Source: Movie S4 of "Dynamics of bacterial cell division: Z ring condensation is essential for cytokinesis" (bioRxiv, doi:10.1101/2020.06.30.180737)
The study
The authors use live fluorescence microscopy of Bacillus subtilis to follow the proteins of the cell division machinery, including FtsZ, a tubulin homolog that forms filaments, and proteins that bind it. They ask how these proteins move and work together.

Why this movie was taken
It supplies raw data for measuring how long individual FtsZ subunits stay in filaments. Cells of strain bAB309 express FtsZ-HaloTag (in the matching figure, induced with 20 µM IPTG for 2 hours and sparsely labelled with 40 pM of the dye JF549-HTL, so that spots report single labelled molecules). Single greyscale panel, TIRF microscopy, which lights only the region near the coverslip. One frame every 500 ms for 50 s. Scale bar 5 µm.

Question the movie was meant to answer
Where do labelled FtsZ molecules appear, do they move, and how long does each remain visible?

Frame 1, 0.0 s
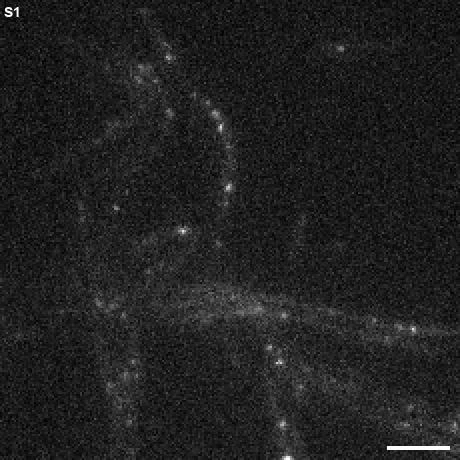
These are chains of *Bacillus subtilis*, rods that divide by building a septum across the middle. FtsZ subunits bind GTP and polymerise into filaments, which FtsA and SepF tether to the inner face of the membrane, and other FtsZ-binding proteins help bundle them into the Z ring. Earlier work shows that these filaments treadmill: subunits join one end and leave the other after GTP hydrolysis, so the filament travels around the cell while each subunit inside it stays put. A labelled subunit should therefore appear, hold its position and vanish, and the time it stays visible estimates its residence in the filament, unless the dye bleaches first.

At this moment, a small fraction of the FtsZ-HaloTag carries dye. Compact spots lie along the curving and branching chains, consistent with molecules held near the membrane, probably in filaments; the brightest may contain more than one. The fainter haze that traces the cell bodies is probably freely diffusing FtsZ, blurred during the exposure, plus autofluorescence. No complete Z rings are outlined, as expected with so few labelled subunits, so the division stage of each cell cannot be read. A few spots lie apart from any visible cell and could be dye stuck to the glass. One frame cannot show movement or lifetime.

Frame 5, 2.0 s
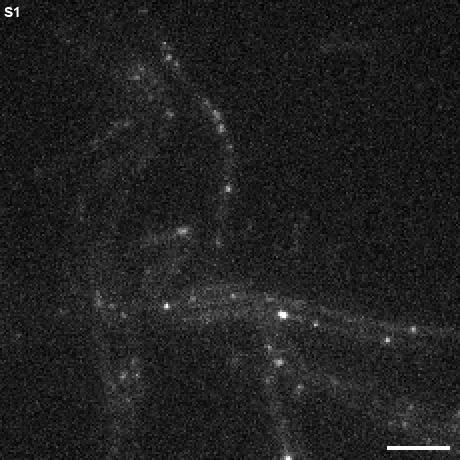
FtsZ subunits are probably exchanging between the cytoplasm and stationary filaments: labelled molecules appear and vanish within seconds but barely move while visible. A molecule emerges at the near end of the broad horizontal bundle of cells at about 1 s, then brightens and stays put, as expected if a diffusing subunit is captured by a membrane-bound filament. Farther along, a spot already faintly present grows much brighter in place, perhaps because more labelled subunits joined within the same unresolved spot, or because it came closer to the coverslip.

Other molecules are lost. The isolated upper spot and one in the descending chain both disappear between 1.0 and 1.5 s, through filament release or bleaching, which these frames cannot separate. Several others, including one on the curved chain, persist throughout, so their lifetimes exceed 2 s. The isolated upper spot sat on a faint cell outline, so dye on bare glass is less likely there than I suggested.

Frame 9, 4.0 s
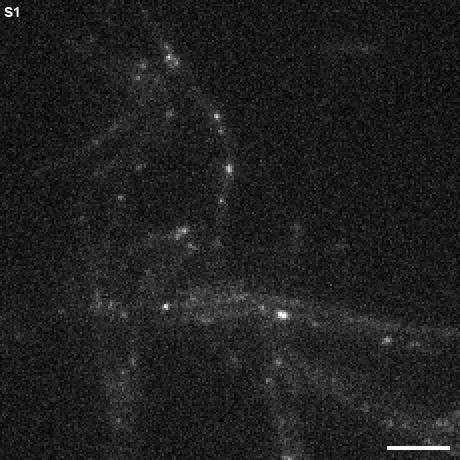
Labelled FtsZ subunits keep exchanging at fixed sites, which fits filaments whose subunits stay put until released. On the curved chain, a bright molecule appears at 2.5 s about 1.6 µm from one already present. Both are visible in that frame, then the older one is gone by 3.0 s while the newcomer holds its place through 4.0 s. Their overlap favours arrival and loss of separate molecules, although a hop during one long exposure could look similar. Another molecule emerges farther down the chain at about 3.5 s and stays put.

On the broad bundle, one molecule disappears between 2.5 and 3.0 s, while its neighbour remains. The subunit that arrived at about 1 s is still there, so it has lasted roughly 3 s. The brightest spot also persists almost unchanged; if it holds several labelled subunits, its duration would overestimate a single residence time. Release and bleaching remain indistinguishable for individual losses.

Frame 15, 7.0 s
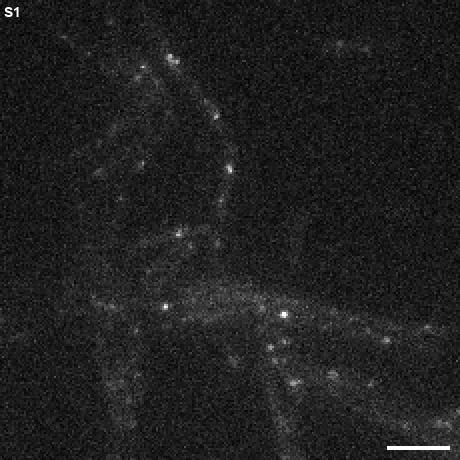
FtsZ subunits keep cycling on and off stationary filaments, with the clearest arrivals now in the chain descending from the broad bundle. A labelled molecule appears there at 4.5 s. Two more, about 1.2 µm apart, follow at 5.0 s some 3.4 µm nearer the bundle, and all three hold their places through 7.0 s. Such spacing suggests captures at separate sites rather than within a single Z ring.

The brightest spot is elongated until 5.0 s, then shrinks to a compact point at 5.5 s as one side vanishes. This supports its having held at least two labelled subunits, one then released or bleached, so the slight shift of its centre need not be movement.

Visible stays already run to several seconds: a molecule inside the bundle, present since about 1.5 s, is nearly gone at 7.0 s, whereas the subunit at the near end has stayed about 6 s and is still bright. On the short arched cell above the bundle, a spot is lost between 5.0 and 5.5 s, and a bright one appears at 6.5 s about 0.5 µm away, so a new subunit is likelier than blinking at one site.

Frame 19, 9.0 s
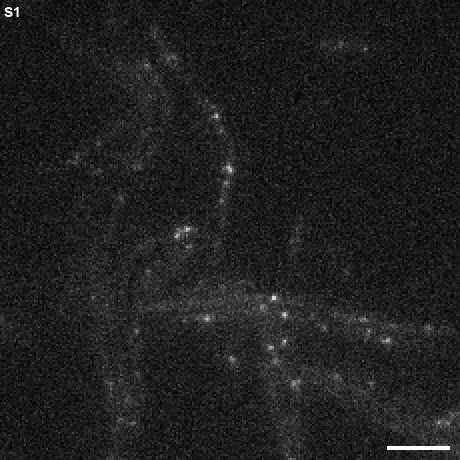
FtsZ filaments keep turning over their subunits without visibly moving them. The labelled molecule captured at the near end of the broad bundle at about 1 s is dimmer at 8.5 s and gone by 9.0 s, a visible stay of about 7.5 to 8 s. That is a minimum residence if its dye bleached before the filament released it.

The brightest spot drops sharply between 7.5 and 8.0 s, then holds at the lower level. Such a step suggests another labelled subunit was lost from a shared site, and the paired spot at the top of the curved chain likewise fades to one point and then to a faint trace.

Meanwhile, new subunits bind. One in the bundle is diffuse at 8.0 s and compact from 8.5 s, perhaps because it was still mobile before capture; another appears at 8.5 s about 1.6 µm from the brightest spot. On the arched cell above the bundle, a second molecule strengthens beside the first. The three recent arrivals in the descending chain stay put, now for at least 4 s.

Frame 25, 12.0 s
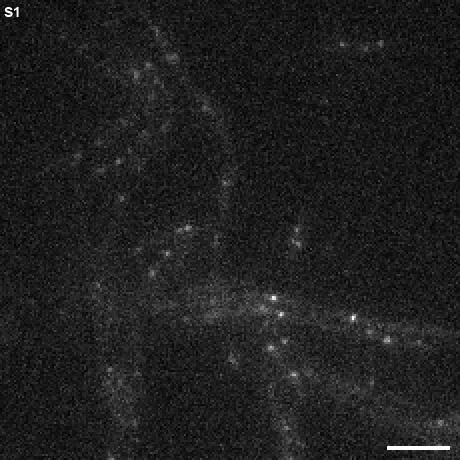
FtsZ filaments continue to swap subunits, and one exchange shows how turnover can mimic movement. Where the branches meet the broad bundle, the long-lived spot that had lost signal at 8.0 s broadens and brightens at 9.5 to 10.0 s, then becomes a compact spot about 0.25 µm away that stays put to 12.0 s. Probably a second labelled subunit bound beside the first, which was then released or bleached; a short slide is less likely, because the brightness rose while both positions were occupied. The subunit that bound nearby at 8.5 s holds still throughout, so the cells did not shift. In the descending chain, a new spot about 0.7 µm from an older one likewise overlaps with it at 11.0 s and then replaces it, while the nearby pair holds still.

Farther back in the bundle, the other molecule captured at 8.5 s vanishes between 11.0 and 11.5 s. On the curved chain, two bright molecules vanish separately, by 11.0 s and 12.0 s. On the arched cells above the bundle, one subunit firms up at 9.5 s and another appears at 11.0 s, both staying put, while one of the older pair is lost by 11.5 s.

The isolated upper outline now carries three spots in a row, further support for a cell there rather than dye on glass.

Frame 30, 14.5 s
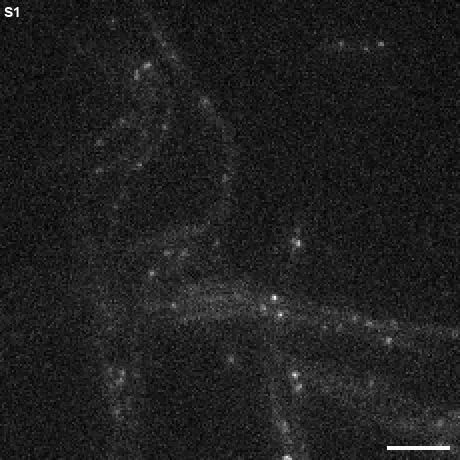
FtsZ filaments keep replacing subunits while retained molecules hold their places, seen best in the descending chain. One labelled molecule there dims at 12.5 s and is gone by 13.0 s. A neighbour weakens by 14.0 s and is lost by 14.5 s. Just beyond them, a subunit faintly visible at 13.0 s is bright by 13.5 s, about 1 µm from an older molecule that never leaves its place. These staggered losses and the arrival suggest independent exchange, as expected if filaments persist while their members change, although bleaching could account for either loss.

Where the branches meet the broad bundle, three molecules stay fixed throughout. Farther along the bundle, another spot drops sharply between 12.0 and 12.5 s but remains dimly visible, so one of several labelled subunits was probably lost.

On the arched cell above the bundle, a molecule fades by 14.0 s and is gone by 14.5 s. The curved chain has few bright spots now, only weak ones that flicker near one site. The three spots on the isolated upper outline all persist.

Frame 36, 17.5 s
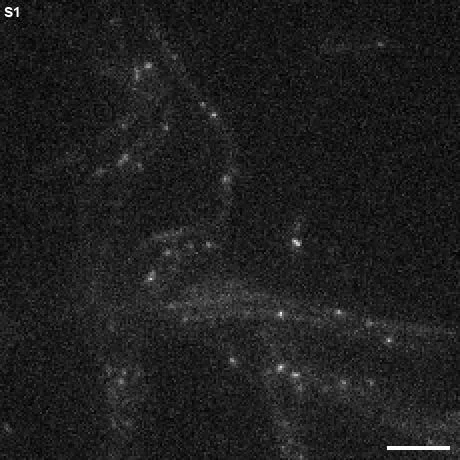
Individual FtsZ subunits keep leaving fixed sites at different times while others join nearby. Where the branches meet the broad bundle, one of the three retained molecules fades by 16.5 s and the brightest is lost between 17.0 and 17.5 s, yet the third never moves. Such staggered loss fits independent release or bleaching better than a whole filament detaching, although these molecules may not share a filament.

A subunit within the bundle appears at 15.0 s and is gone by 16.5 s, perhaps a brief residence or early bleaching. Farther along, another firms up between 16.5 and 17.0 s and stays put. In the descending chain, a new molecule is clear at 17.0 s and brighter at 17.5 s beside an older one.

On the curved chain, a newcomer bright by 16.0 s sits about 1 µm from an older spot; both remain at 17.5 s, favouring fresh binding over movement. On the isolated upper outline, two of three molecules vanish between 17.0 and 17.5 s, possibly by coincidence; the third persists, arguing against a general focus loss.

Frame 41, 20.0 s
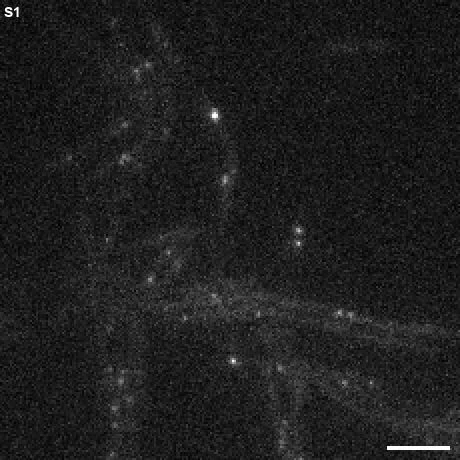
FtsZ subunits keep binding and leaving at fixed sites, and the clearest gain is above the broad bundle. A second labelled molecule becomes distinct there by 18.5 s, about 1.1 µm from the first, and strengthens while both hold still. The first had been elongated and bright; it drops to a compact point by 18.5 s, probably because one of two unresolved labelled subunits was released or bleached. On the curved chain, one spot brightens in place from 18.0 s, perhaps as another labelled subunit joined, while its neighbour is lost by 19.0 s.

Within the bundle, a molecule bright at 19.0 and 19.5 s is nearly gone by 20.0 s, a brief stay. Farther along, a newcomer binds beside an older subunit at 19.0 s, and both remain.

In the descending chain, two neighbouring molecules dim together by 18.5 s, though one persists faintly. Shared filament loss or a small local height change could explain this, as could coincidence. The isolated upper outline loses its last molecule by 19.5 s, but its faint haze remains, so the cell has not left the illuminated layer.

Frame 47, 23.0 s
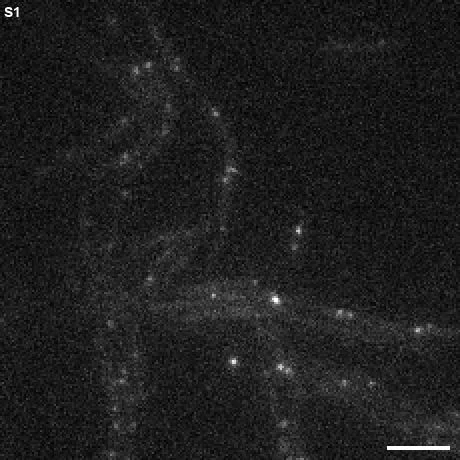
FtsZ filaments keep capturing subunits at fixed sites, and arrivals stand out in this interval. In the broad bundle, a labelled molecule absent at 21.5 s is bright at 22.0 s and holds its place through 23.0 s. Such a sudden start fits a diffusing subunit being caught, although a dye leaving a dark state could look similar. Farther along, another appears at 21.5 s and stays put.

On the curved chain, a second molecule becomes distinct by 22.0 s, just under 1 µm from an older one; both remain. The chain's brightest spot falls in two steps, by 21.5 s and again by 23.0 s, to about a third of its earlier signal, which suggests several labelled subunits leaving or bleaching one at a time.

Above the bundle, one of the pair vanishes by 20.5 s, and signal returns at 23.0 s about 0.4 µm away, so a new subunit is likelier than blinking. Beneath the bundle, by contrast, an isolated spot dims around 21.5 s and recovers in place by 22.5 s. Blinking or replacement at one site could explain that. A faint, slightly elongated patch of haze lay there before the spot formed, so this is probably a small piece of a cell that reaches the illuminated layer, not dye on bare glass.

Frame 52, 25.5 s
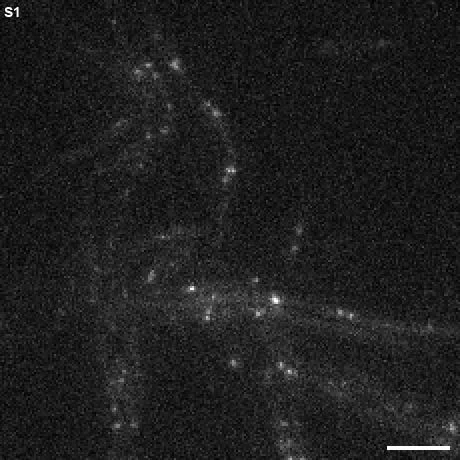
FtsZ filaments across the broad bundle capture several subunits in quick succession, and those subunits then stay put. One labelled molecule appears along the bundle's lower side at 23.5 s. Another starts abruptly on its upper side at 24.0 s, and a third, faint at 23.5 s near the brightest spot, is clear by 24.5 s. All remain at 25.5 s. Their sites lie microns apart, so these are probably independent captures.

Losses continue elsewhere. Toward the bundle's far end, one molecule weakens at 25.0 s and is gone by 25.5 s. Above the bundle, the brighter of the pair dims by 25.5 s while its neighbour holds.

On the curved chain, a molecule becomes distinct at 25.0 s about 0.9 µm from an older one that stays, which favours binding over movement.

The isolated spot beneath the bundle drops sharply between 24.5 and 25.0 s but remains dimly visible. A second dimming at one site keeps blinking plausible, though loss of one of several dyes would also fit.

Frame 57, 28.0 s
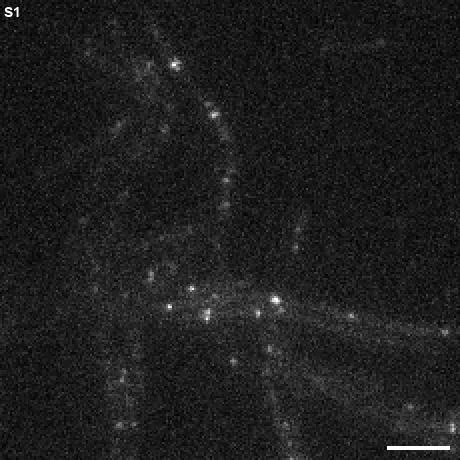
FtsZ subunits leave some sites while others are captured nearby, most visibly in the descending chain. Two neighbouring molecules weaken there from 26.0 s and fade from view by 27.0 s, while another appears at 26.5 s about 1.6 µm away and then holds still. Treadmilling, tens of nanometres per second in earlier work, could not cover that distance in half a second, so fresh binding is likelier, although one molecule could have been released, diffused and rebound.

In the broad bundle, a molecule absent at 27.0 s is bright at its near end at 27.5 s, a sudden capture. Another becomes distinct beside the brightest spot by 27.0 s. Farther along, one of a close pair is lost between 27.0 and 27.5 s while its partner stays, through independent release or bleaching.

On the curved chain, a subunit binds by 26.5 s and stays put; an older molecule nearby persists through 27.0 s, then fades. Their overlap again argues against movement.

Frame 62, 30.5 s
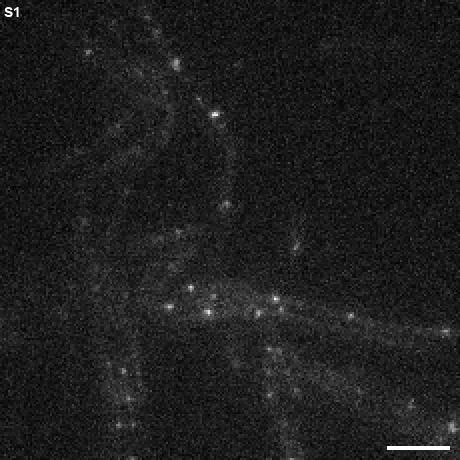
FtsZ filaments mostly lose labelled subunits from the broad bundle while a few new ones bind in the chains below it. On the bundle's lower side, two molecules about 0.5 µm apart separate clearly by 28.5 s; one is gone by 30.0 s, while its partner stays put. The brightest spot drops by about a quarter between 28.5 and 29.0 s and weakens further by 30.5 s, which fits loss of some of several labelled subunits. Five other molecules in the bundle persist in place, so neither loss looks like a general focus change.

In the chain descending from the bundle, two molecules about 2 µm apart emerge faintly at 29.0 s and remain, probably separate captures. Above the bundle, one subunit is lost by 28.5 s, as is another on the curved chain.

The isolated spot beneath the bundle vanishes by 28.5 s, but diffuse signal lingers there from 29.0 s. Mobile FtsZ in a faint cell could explain this, making dye fixed to bare glass less likely.

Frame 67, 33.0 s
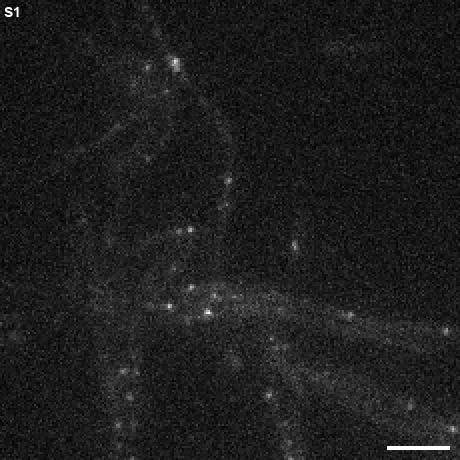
FtsZ filaments lose several labelled subunits while capturing others, and molecules that remain still hold their places. Where the branches meet the broad bundle, two bright molecules nearly 2 µm apart both vanish between 30.5 and 31.0 s. A third beside them stays until about 32.0 s, and three toward the bundle's near end persist throughout, so a general focus loss is unlikely. The paired loss is probably coincidence between separate filaments, through release or bleaching.

On the curved chain, a molecule starts abruptly at 31.5 s, about 1.9 µm from an older, fainter one, and both remain at 33.0 s, which favours fresh binding. Farther up, a very bright molecule weakens from 31.5 s and is gone by 32.5 to 33.0 s. The topmost spot instead brightens and lengthens in place, perhaps as another labelled subunit joined an unresolved site.

On the arched cell just above the bundle, a subunit emerges at 31.5 s about 1 µm from an older one. Both stay fixed, though their relative brightness changes, so the apparent shift of signal need not be movement.

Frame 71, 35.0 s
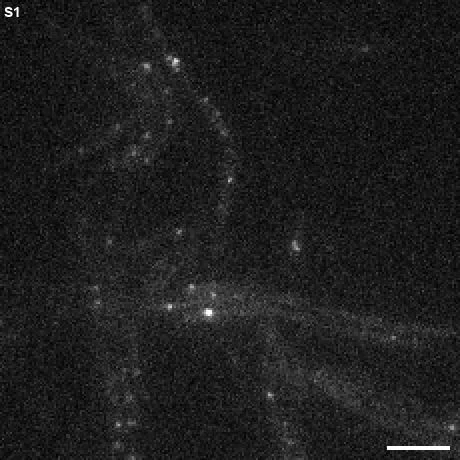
FtsZ filaments at the bundle's near end gain signal at a fixed site, while sites farther along lose theirs. One molecule there brightens sharply between 33.0 and 33.5 s and holds that level through 35.0 s without moving. Three neighbours show no matching rise, so a second labelled subunit probably joined within the same unresolved spot, although dye recovery or a slight local approach to the coverslip is possible.

Along the bundle, the molecule that bound at 19.0 s is gone by 34.5 s, having kept its place and brightness for about 15 s. Unless it was replaced unseen at the same site, some subunits stay far longer than the few seconds seen elsewhere. The molecule at the bundle's far end dims at 34.5 s and is lost by 35.0 s. Above the bundle, the brighter of the pair on the arched cell vanishes between 34.0 and 34.5 s while its partner stays, fitting independent release or bleaching.

In the chains beyond the near end, two molecules about 1.3 µm apart emerge by 34.5 s and remain, probably fresh captures. On the lower branch, a spot drops out at 34.0 s and returns in place at 34.5 s; this suggests blinking, which would split one residence into two. The diffuse signal beneath the bundle fades by 35.0 s.

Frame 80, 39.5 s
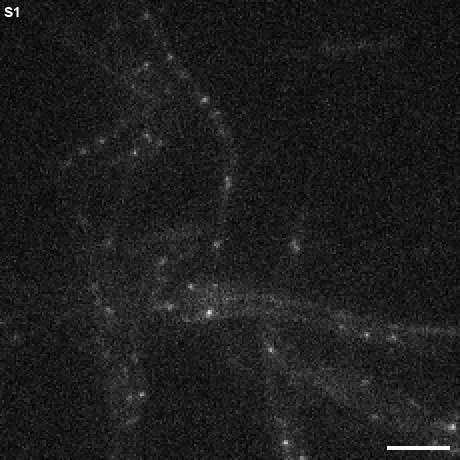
FtsZ filaments lose the labelled subunit they seemed to gain at the bundle's near end. That fixed site keeps its raised brightness through 37.0 s, then drops by 38.0 s and holds there without moving. A step up followed by a step down supports a second subunit having shared the site for about 4 s before release or bleaching, rather than a lasting approach to the coverslip.

On the lower branch, a molecule binds by 37.0 s about 3.5 µm from an older one. Both are visible then, and only the newcomer remains from 38.0 s, so this is exchange, not travel. On the branch beside it, another subunit appears by 36.0 s, stays put, and is gone by 39.5 s, a visible stay of roughly 3 to 4 s.

Farther along the bundle, a capture by 36.0 s persists beside its older neighbour, and above the bundle another is clear by 39.0 s. The curved chain's bright topmost site fades from 37.0 s.

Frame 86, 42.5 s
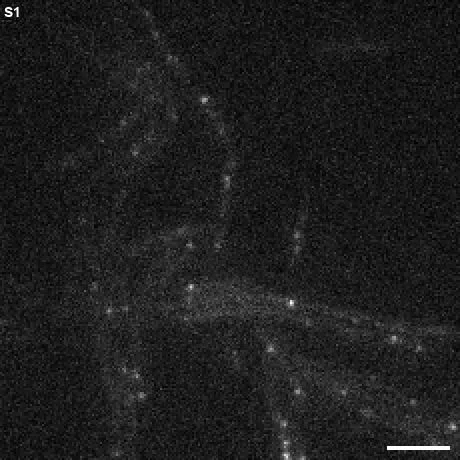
FtsZ filaments lose two labelled subunits at the bundle's near end. The brightest signal there is strong until 40.0 s, weaker at 40.5 s and gone by 41.0 s. Beside it, the molecule captured at 27.5 s is gone by 40.0 s after about 12 s, during which its centre stayed within 0.1 µm. A filament treadmilling at the 19 to 28 nm/s measured in earlier work [PMC8079713] would advance 0.2 to 0.3 µm in that time, so this subunit did not travel at such a speed. Less than 3 µm away, another molecule holds its place throughout, so a focus change is unlikely, though release and bleaching still look the same.

Farther along the bundle, a capture begins at 42.0 s and brightens sharply by 42.5 s in the same place. The first frame may have caught only part of its stay, or a second labelled subunit may have joined. A fainter molecule about 1.3 µm away was last seen at 41.0 s; the gap favours exchange, although release and rebinding of one molecule remains possible. Toward the far end, one of a pair is lost by 41.5 s while its partner stays.

On the branch beneath, a molecule faint at 40.5 s is clear from 41.0 s and remains fixed. Lower still, newcomers join an older site, giving three spots 1 to 1.5 µm apart by 42.5 s, probably separate captures. In the narrow cell above the bundle, a new molecule binds abruptly at 40.0 s about 1 µm from an older, elongated spot that stays.

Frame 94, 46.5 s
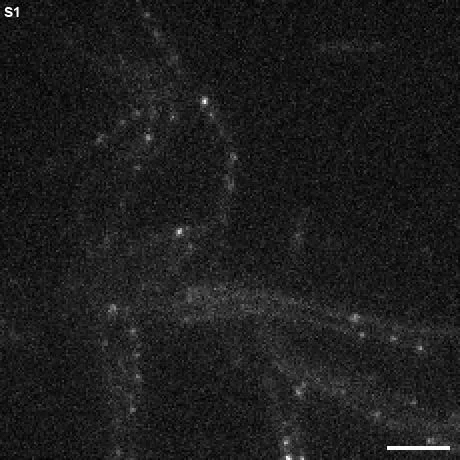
FtsZ filaments in the near half of the broad bundle lose their labelled subunits, while filaments elsewhere capture new ones. The molecule first seen there at 42.0 s holds its place through 45.0 s and is gone by 45.5 s, a visible stay of 3 to 3.5 s. The one at the near end, at a site occupied since 24.0 s, fades at 45.0 s and is nearly gone by 45.5 s. The diffuse haze persists, so the cells are still illuminated, but release and bleaching remain inseparable.

On the arched cell just above the near end, haze at 43.0 s gives way to a compact spot at 44.0 s that is bright from 44.5 s and stays put, as expected if a mobile subunit was captured. Toward the far end, one molecule binds by 43.5 s and another appears abruptly at 46.5 s about 1.5 µm away, beside two older molecules that never move.

At the top of the chain descending from the bundle, a molecule held in place since 37.0 s drops at 45.0 s and is gone by 45.5 s, an apparent stay of about 8 s. In the other descending chain, beyond the near end, one subunit is lost by 44.5 s and another appears at 45.0 s about 5 µm away, too far for treadmilling, so separate exchange is likelier.

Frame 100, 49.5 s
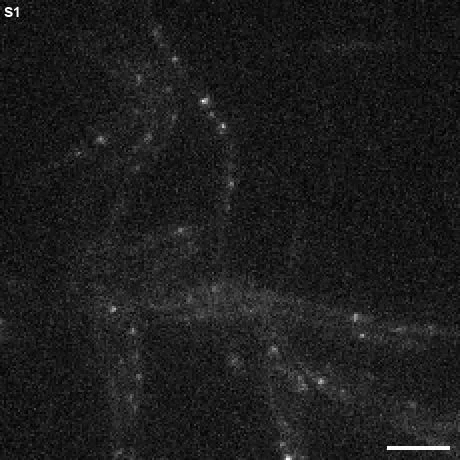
FtsZ filaments keep exchanging subunits to the end of the recording, with new captures now clearest on the branches below the broad bundle. On one branch, a labelled molecule appears abruptly at 47.5 s, about 2 µm from an older site that remains visible, and holds its place through 49.5 s. Another appears at 49.0 s nearer the bundle, and one on the curved chain at the same time. The bright molecule about 2.4 µm from the curved-chain newcomer never leaves its site, which favours fresh binding over travel.

Toward the bundle's far end, one molecule is lost by 47.0 s and another dims at 49.0 s and is gone by 49.5 s, while their two neighbours stay put. Just above the near end, the subunit bright since 44.5 s drops sharply at 47.5 s, but weaker signal lingers at that site, perhaps from a second labelled subunit.

Overall, molecules stay for seconds without clear travel, consistent with treadmilling filaments whose subunits stay put. The treadmilling itself is not visible here, and bleaching could shorten the apparent residences.

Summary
*Bacillus subtilis* FtsZ polymerises into membrane-bound filaments that, in earlier work, treadmill: subunits join one end and leave the other, so filaments travel while each subunit stays put. Here sparse labelled FtsZ-HaloTag fits the subunit side of that process. Diffusing molecules, probably the haze in the cell bodies, become compact spots when captured, hold their places for about one to more than ten seconds, and vanish.

A subunit captured at about 1 s in the broad bundle lasted until 9.0 s, and one captured at 27.5 s stayed about 12 s within 0.1 µm of one point. Losses often came in steps, as at 5.5 and 8.0 s, suggesting that labelled subunits sometimes shared an unresolved site. Neighbours usually left at different times (12.5 to 17.5 s), as expected of independent release or bleaching. One near-end site gained signal at 33.5 s, fell by 38.0 s and was empty by 41.0 s. New captures continued to 49.0 s. Filament travel and Z rings were not resolved.

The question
Partly answered. Labelled molecules appear all along the cell chains, often at sites used before. They show no clear travel: older and newer spots often coexist (2.5 s, 16.0 s, 31.5 s), which favours exchange. One apparent 0.25 µm shift (10.0 s) came with a rise in brightness, as overlap of two molecules would give. Short slides cannot be excluded in every case.

Visible stays range from about 1 s (19.0 to 19.5 s) through 7.5 to 8 s (1 to 9.0 s) to 12 s (27.5 to 39.5 s) and about 15 s (19.0 to 34.0 s). Among about 200 bright appearances that began and ended within the recording, the median was about 6 s, or 4 to 8 s depending on how bright a spot must be to count. That is not a residence time: bleaching and blinking shorten visible stays, shared or quickly refilled sites lengthen them, and 500 ms frames miss brief binding. The match to Movie S4 is uncertain because of the printed label, but the study's Movie S1 shows dense Z rings, unlike these sparse spots.

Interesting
1. Capture sites recur. Of 248 bright appearances, 92 began within about 0.5 µm of one that had ended more than 5 s before, against about 33 expected for random positions along the cells. On the curved chain the busiest sites lie about 4.5 to 6 µm apart, similar to the roughly 4 µm between Z rings along a chain in Movie S1. They are probably Z rings that repeatedly capture subunits. Sure of recurrence, moderately sure of the cause. Test: image a ring marker such as ZapA or EzrA in the same cells.

2. Spot number falls only from about 46 per frame in the first 10 s to 40 in the last 10 s, and the cell haze above background by about 7%. A mobile labelled pool probably keeps supplying filaments, with bleaching too slow to exhaust it, although this does not give the bleaching rate of bound molecules. Moderately sure. Test: repeat at several laser powers and frame intervals.

3. Some molecules disappear almost together: two on the upper outline at 17.5 s and two in the bundle at 31.0 s. Such pairs, within about 3 µm and in the same frame, were no commoner than expected after the loss times were randomised (11 against about 11), so coincidence is enough to explain them. Fairly sure, though with few pairs a rare whole-filament loss would be missed. Test: label more densely in two colours and compare with a GTPase-slowed FtsZ mutant.

